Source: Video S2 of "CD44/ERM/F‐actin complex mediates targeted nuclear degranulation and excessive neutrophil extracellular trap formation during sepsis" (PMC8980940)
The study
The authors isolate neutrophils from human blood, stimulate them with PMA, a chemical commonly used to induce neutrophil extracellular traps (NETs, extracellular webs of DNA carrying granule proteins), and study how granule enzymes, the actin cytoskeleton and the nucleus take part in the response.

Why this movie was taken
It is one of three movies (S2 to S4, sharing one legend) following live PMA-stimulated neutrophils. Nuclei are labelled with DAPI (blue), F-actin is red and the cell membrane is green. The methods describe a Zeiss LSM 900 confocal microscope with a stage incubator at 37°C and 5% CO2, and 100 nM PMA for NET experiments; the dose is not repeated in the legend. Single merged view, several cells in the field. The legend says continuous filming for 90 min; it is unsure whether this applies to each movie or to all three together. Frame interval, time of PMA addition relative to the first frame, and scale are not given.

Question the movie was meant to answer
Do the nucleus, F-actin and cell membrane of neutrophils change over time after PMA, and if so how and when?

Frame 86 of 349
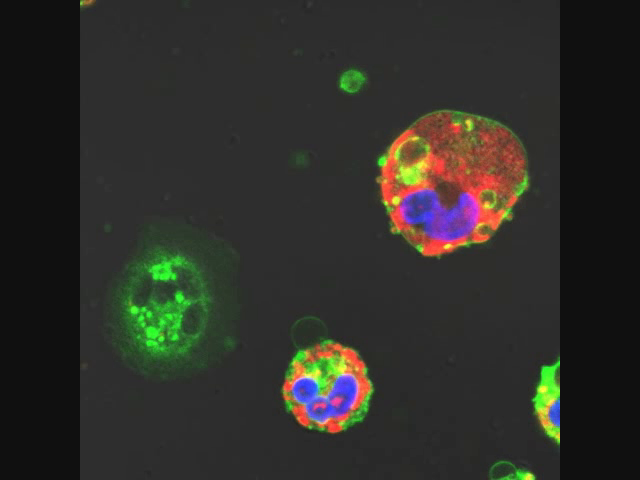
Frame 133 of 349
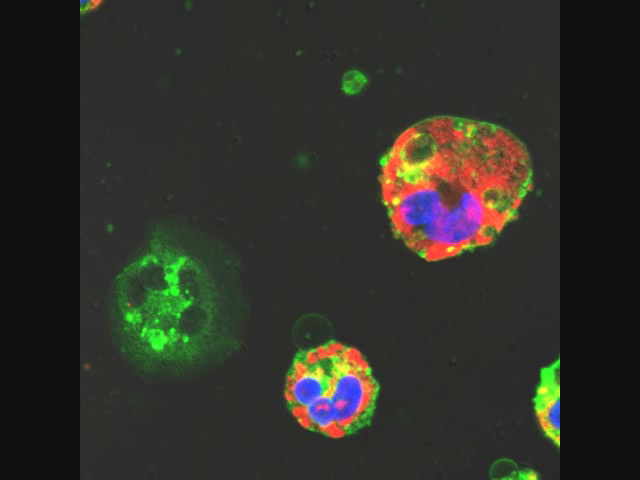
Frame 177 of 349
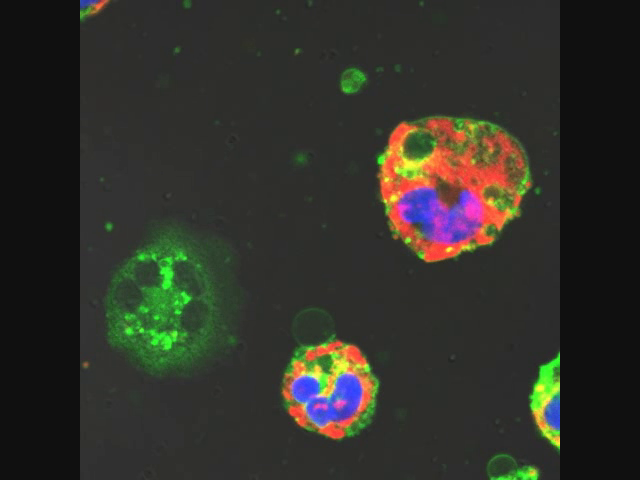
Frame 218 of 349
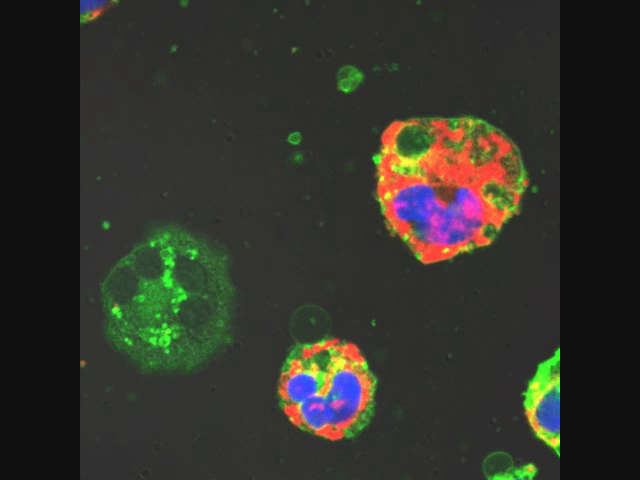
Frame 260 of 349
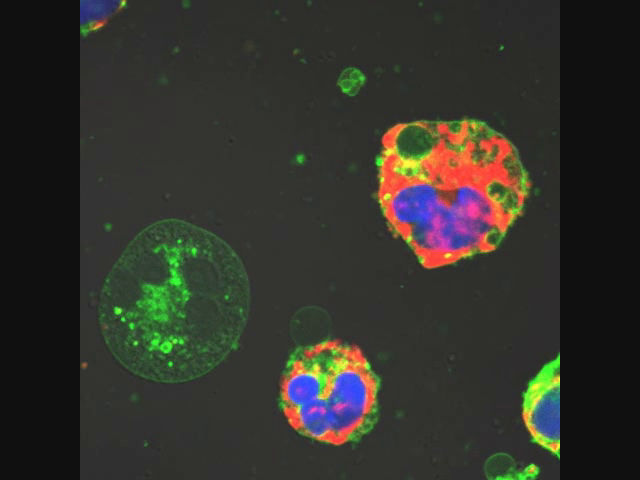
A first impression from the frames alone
The nuclear region first overlapped by F-actin label is the one that later expands and dims most. Seen: from about frame 86 the F-actin label overlaps mainly the lobe facing away from the vacuole, while the lobe beside the vacuole keeps nearly pure DAPI label with a few small F-actin-positive spots. At about 289-344 the overlapped lobe and the lower nucleus swell and lose DAPI brightness more, and the overlap breaks into streaks. In the smaller cell, F-actin overlap also sits at the bridge between lobes, where the nucleus broadens late. Established: actin can enter or assemble in nuclei, and cytoplasmic actin can indent them. Inference: chromatin may loosen first where actin or granule proteins reach it through a local envelope defect or invagination, so lobes of one nucleus need not decondense together. Actin lying above or below that lobe would look the same in a single section.

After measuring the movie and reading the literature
Lobes of one neutrophil nucleus loosen in turn
In 2 of 2 measurable PMA-treated neutrophils in one field, parts of a single nucleus swelled and lost DNA-dye brightness one after another, the part under the most actin label first; but the actin-poor lobes later caught up, and in a different movie 1 of 1 nucleus swelled with almost no actin label over it, so overlap is not required and its role as a cause is untested.

After PMA, neutrophil chromatin swells until it fills the cell. Does the lobe first covered by actin label loosen first and most? The decisive tests, z-stacks with an envelope marker and a nuclear actin probe, cannot be run on these files. The one independent nucleus available, in S1, went against the link: it expanded with an interior almost devoid of red.

In the larger cell the pattern is real. The right lobe and lower nucleus gain red while the lobe beside the vacuole stays nearly free of it. Interior red was equal at frame 65 and 89 against 52 by frame 89. The covered part lost a tenth of its peak DAPI near frame 225, the left lobe near frame 295, about 12 distinct images later, and it grew 3.8-fold against 2.3-fold. The smaller nucleus also loosens in sequence, in the same order as its early red. So the order agrees in 2 of 2 nuclei, in one field.

Several results weaken the causal reading. 'Most' is temporary: in S3, which continues these cells, the larger cell's left lobe, still nearly without red, ends slightly dimmer than the rest, and the smaller cell's left lobe nearly catches up. Block-level prediction holds in 1 of 2 nuclei. The smaller cell's red spots sit in DAPI-poor cores from the first frame.

The recording adds limits. At frame 86 all channels rise and an out-of-focus neighbour sharpens, so the stated onset is partly refocusing or changed settings; the asymmetry begins by frame 77. The left lobe enters the section only at frames 38-50. Summed DAPI more than doubles in both parts, which argues against bleaching but also means more nucleus or dye enters the section. Red is clipped in the merge. Some red is concentrated at the nucleus, since the DAPI-free notch carries less, but a single section cannot say whether it lies inside.

Seen: staged loosening in two nuclei, preceded by unequal actin overlap. Untested: that actin or granule proteins cause it locally. I give that about 12-15%.

The source paper links loosening to actin repolymerisation in time and suggests granules travel along actin to the nuclear membrane; its Figures 2-5 and supplement text show no lobe measurement. Neubert and colleagues describe lamin B1 tearing on at least one side and shape-preserving swelling. One-sided tearing could by itself make lobes loosen unequally. What remains new is the measured delay between lobes in two cells: a modest new case of a known process.

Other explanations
1. Local envelope opening or invagination admits actin and granule proteins and chromatin there loosens first (the first reader's idea): about 15%. For: red asymmetry precedes dimming, regional order agrees in 2 of 2 nuclei, block correlation in the large cell. Against: weak or absent block relation in the small cell (21), S1 without overlap (30), left lobes reach a similar end state without overlap (36). Envelope and protease: untested.
2. Tilt or focus makes lobes enter and leave the section differently: about 20%. For: left lobe enters the section only at f38-50, a neighbour comes into focus, field-wide jump at f86 (30), summed DAPI rises in both parts (20). Against: large outline growth of the body, and a similar order in a second cell elsewhere in the field.
3. Bleaching, gain or bleed-through as main cause: about 5%. Against: lobes of one nucleus behave differently in the same frames, the brightest DAPI lobe has least red, summed DAPI does not fall (20). Red is clipped in the merge, so absolute red is not quantitative.

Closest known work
Nearest opened: PMC6138659 (Neubert 2018; passages). Same: 100 nM PMA, live imaging, chromatin expands, lobuli merge, lamin B1 tears on at least one side at onset, cytoskeletal drugs act mainly before expansion. Differs: describes early expansion as shape-preserving (isomorphic) and, in passages read, reports no lobe-to-lobe delay and no actin overlap as predictor. Left as new: a measured delay between lobes of one nucleus in 2 cells, with early red in the same order.
PMC8899566 (opened, passages): actin and actomyosin needed early for PKC-alpha nuclear entry and envelope rupture; local rupture sites; no per-lobe link in passages read.
Not opened, search abstracts only: PMC4471680 (elastase binds and degrades F-actin before entering the nucleus); PMC12583611 (envelope rupture triggers nuclear F-actin in confined migrating cells). Listing only: PMC7502743 (actin disassembly early in NETosis).

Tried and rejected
Block correlation as general support: clear in the large cell only. Small-cell red spots as PMA-time entry: present from frame 1. Spot-versus-ring DAPI in the small cell: the automatic peak jumped between spot and cleft, not used. Whole-lobe S3 masks: low threshold took in cytoplasm, replaced by fixed core boxes, which do not follow moving chromatin. S3/S4 as replicates: same cells. Frame 86 as biological onset: partly a recording jump. Constant total DAPI as proof of dilution: dropped, the sum rises.

